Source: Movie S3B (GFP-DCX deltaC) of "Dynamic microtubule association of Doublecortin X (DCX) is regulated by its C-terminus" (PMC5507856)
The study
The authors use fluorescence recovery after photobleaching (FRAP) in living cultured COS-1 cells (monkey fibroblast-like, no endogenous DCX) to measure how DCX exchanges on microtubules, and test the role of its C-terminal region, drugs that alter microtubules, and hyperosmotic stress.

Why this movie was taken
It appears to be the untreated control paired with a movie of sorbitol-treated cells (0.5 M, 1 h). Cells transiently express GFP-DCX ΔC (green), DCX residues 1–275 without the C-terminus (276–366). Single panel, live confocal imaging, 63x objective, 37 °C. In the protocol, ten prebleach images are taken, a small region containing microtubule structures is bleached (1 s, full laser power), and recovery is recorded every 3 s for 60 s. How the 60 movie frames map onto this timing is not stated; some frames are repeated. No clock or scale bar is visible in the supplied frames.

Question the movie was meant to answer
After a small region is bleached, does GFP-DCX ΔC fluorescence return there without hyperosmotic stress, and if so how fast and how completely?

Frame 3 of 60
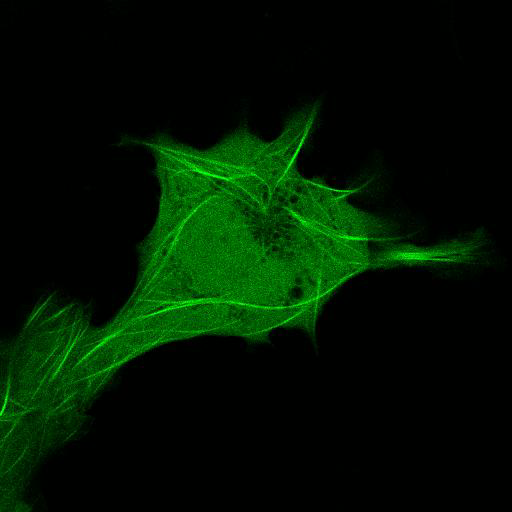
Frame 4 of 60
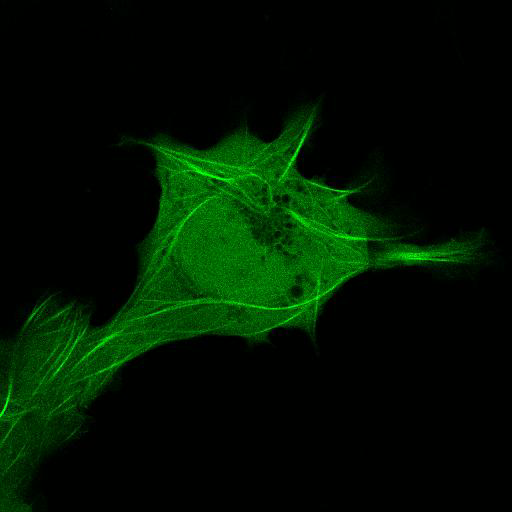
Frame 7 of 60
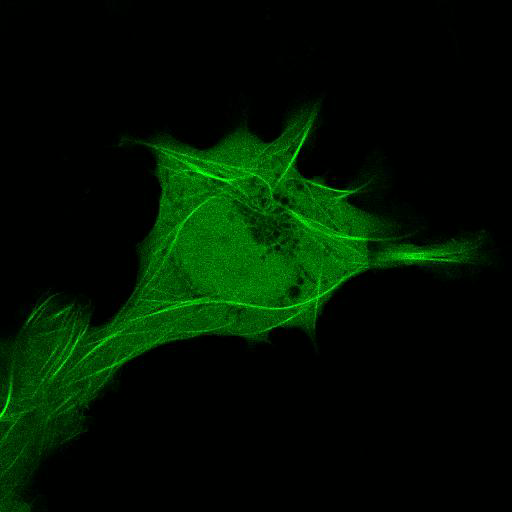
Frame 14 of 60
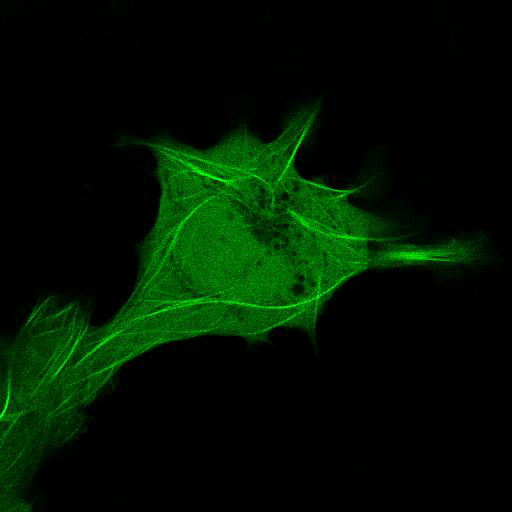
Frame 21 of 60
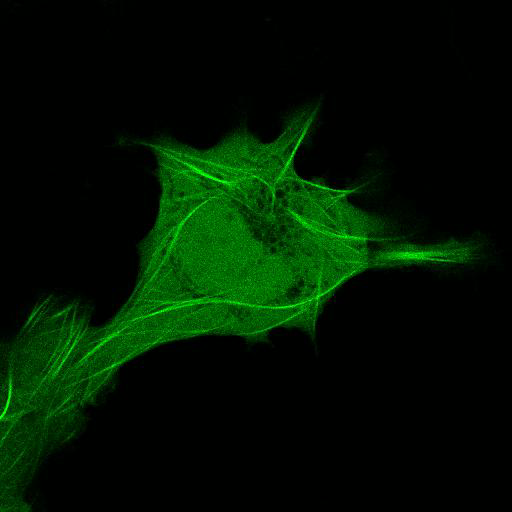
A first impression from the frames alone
A large nuclear pool of GFP-DCX ΔC stays isolated while the cytoplasm mixes. The frames show the presumed nucleus filled as brightly as the cytoplasm. The bleach stops sharply at its border. The nucleus keeps about 99% of its signal at frame 4 and does not visibly drain while the patch refills from about 71% to about 100%. The nuclear pool is therefore not simply haze above or below the nucleus. Established knowledge: passive pore passage is slow for proteins above roughly 40–60 kDa, and this fusion is about 58 kDa; a DCX import signal near residues 47–70 has been reported and ΔC keeps it. Inference: the nucleus fills over hours by import, slow leakage or mitotic trapping, and contributes almost nothing to this recovery. A nuclear fraction of a microtubule protein is not explained by the background, and counting it as available supply would bias a whole-cell FRAP correction.

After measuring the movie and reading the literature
Nuclear shortened doublecortin exchanges slowly with cytoplasm
After part of the cytoplasm was bleached in cells making fluorescent doublecortin, the loss spread through the cytoplasm but largely stopped at the nucleus in 3 of 3 cells where this could be tested, and in the one cell where leakage could be timed no leak was found, as expected for a protein this large.

Truncated doublecortin decorates microtubules in this COS-1 cell, but a soluble share also fills a smooth oval. The first reader said that this share stays apart while the cytoplasm mixes. The tests that would settle the cause, bleaching the whole nucleus, a DNA dye and an import mutant, cannot be run on these files.

The observation holds. The patch loses about 27% and returns to its starting level by the end, while the nucleus keeps 99.3% at frame 4. Distance does not explain it. Over the first three post-bleach frames, no cytoplasm sector at the same distance kept as much signal as the nucleus: 0 of 7 here, 0 of 14 in a nocodazole-treated cell, 0 of 10 in a full-length cell. That is 3 of 3 testable cells. Two further truncated-protein cells were bleached too far away, and there some sectors equal or exceed the nucleus. In this cell the nuclear side nearest the bleach loses about 2%, so the border is sharp but not perfect.

The no-leak claim rests on one cell. Here the fit gives zero, and injected leaks of 0.02-0.1 per frame are detected. In the other four movies injected leaks are not recovered, so neither the positive fit in the nocodazole cell nor the zeros count. Drift weakens late frames. The supported statement is slow exchange, below about 0.015 per frame, not isolation.

The oval is very probably the nucleus: nucleoli are visible in the nocodazole cell, and SiR-tubulin panels show a tubulin-free oval filled with the construct. Slow passage is expected for a fusion just above 50 kDa, but size as the cause is inferred and the route of entry untested. Free GFP is unlikely but not excluded, because EGFP also needs minutes. The feared bias in the whole-cell correction is 0.02 or less.

The paper pictures filled nuclei in Figs 2C, 3C, 5C, S5 and S6; Figs 4 and 6 pool only patch recovery, and Fig. S1 shows only the bleached box. I found no text on the nuclear pool. Slow nuclear exchange is known for EGFP-LC3 in COS-7 and DCX import for glioma cells. This is a further case.

One lead remains. Nuclear signal exceeds cytoplasm in 2 of 4 truncated movies and is about equal in 2, against 0.59 in the single full-length movie. Published panels mostly agree, but taxol cells reverse it. Expression-matched nuclear ratios in the authors' 45-cell sets would test it.

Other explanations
1. Out-of-focus cytoplasm seen over the nucleus: about 3%. Against: N/C 1.11 and 1.61 and the edge step. For: 1-2% loss near the edge could be blur; no z-stack.
2. Nucleus only farther from the bleach: about 2%. Against: 0 of 31 matched sectors in 3 cells.
3. Slow leak below about 0.015 per frame: not excluded, and compatible with the main reading; 'isolated' should read 'slow'.
4. Free GFP or a fragment as the main nuclear component: about 10%. For: EGFP itself takes up to 5 min to re-equilibrate in COS-7, so this movie may not exclude it, especially if frames are 1 s apart; several blots are cropped. Against: one main band just above 50 kDa; 2 of 2 GFP-vector cells pictured have nuclei dimmer than or equal to cytoplasm.
5. Chromatin-bound nuclear pool: untested, no nuclear bleach.

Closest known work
Nearest in behaviour: PMC2843706 (passages opened). EGFP-LC3, another microtubule-associated protein, is enriched in COS-7 and HeLa nuclei and crosses the envelope much more slowly than EGFP, shown by whole-compartment bleaching. Same behaviour, stronger assay, different protein.
Nearest in protein: PMC7017634 (passages opened). DCX enters glioma nuclei by importin/Ran through residues 47-70. DeltaC keeps these. It used no photobleaching in what I read and says nuclear accumulation occurs only in glioma cells, which these COS-1 images do not fit.
PMC9437005 (title and opening only): size-dependent passive pore passage.
PMC5507856 (source, opened): DeltaC exchange on microtubules; nuclear pool not analysed in the passages read.
PMC9122500, PMC7726794, PMC8352597 (openings only): microtubule binding of DCX or DCLK1.
Left as new: only that the behaviour is seen for DCX, in 3 cells, and the unproven link of the C-terminal region to nuclear share.

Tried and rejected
Leak limits from the other four DCX movies: rejected, injected leaks of 0.02-0.1 are not recovered; this also removes the positive nocodazole fit and the negative WT fit (-0.030 +/- 0.013) as evidence. Short 15-frame fits: errors 0.08-0.26. Late nuclear constancy as proof: drift of -19% to +11%. Near/far ratio inside the nucleus: scattered 1-2% dips, not decisive. Large correction bias: 0.02 or less. S2B and sorbitol as replicates: the sector test cannot separate nucleus from cytoplasm there.

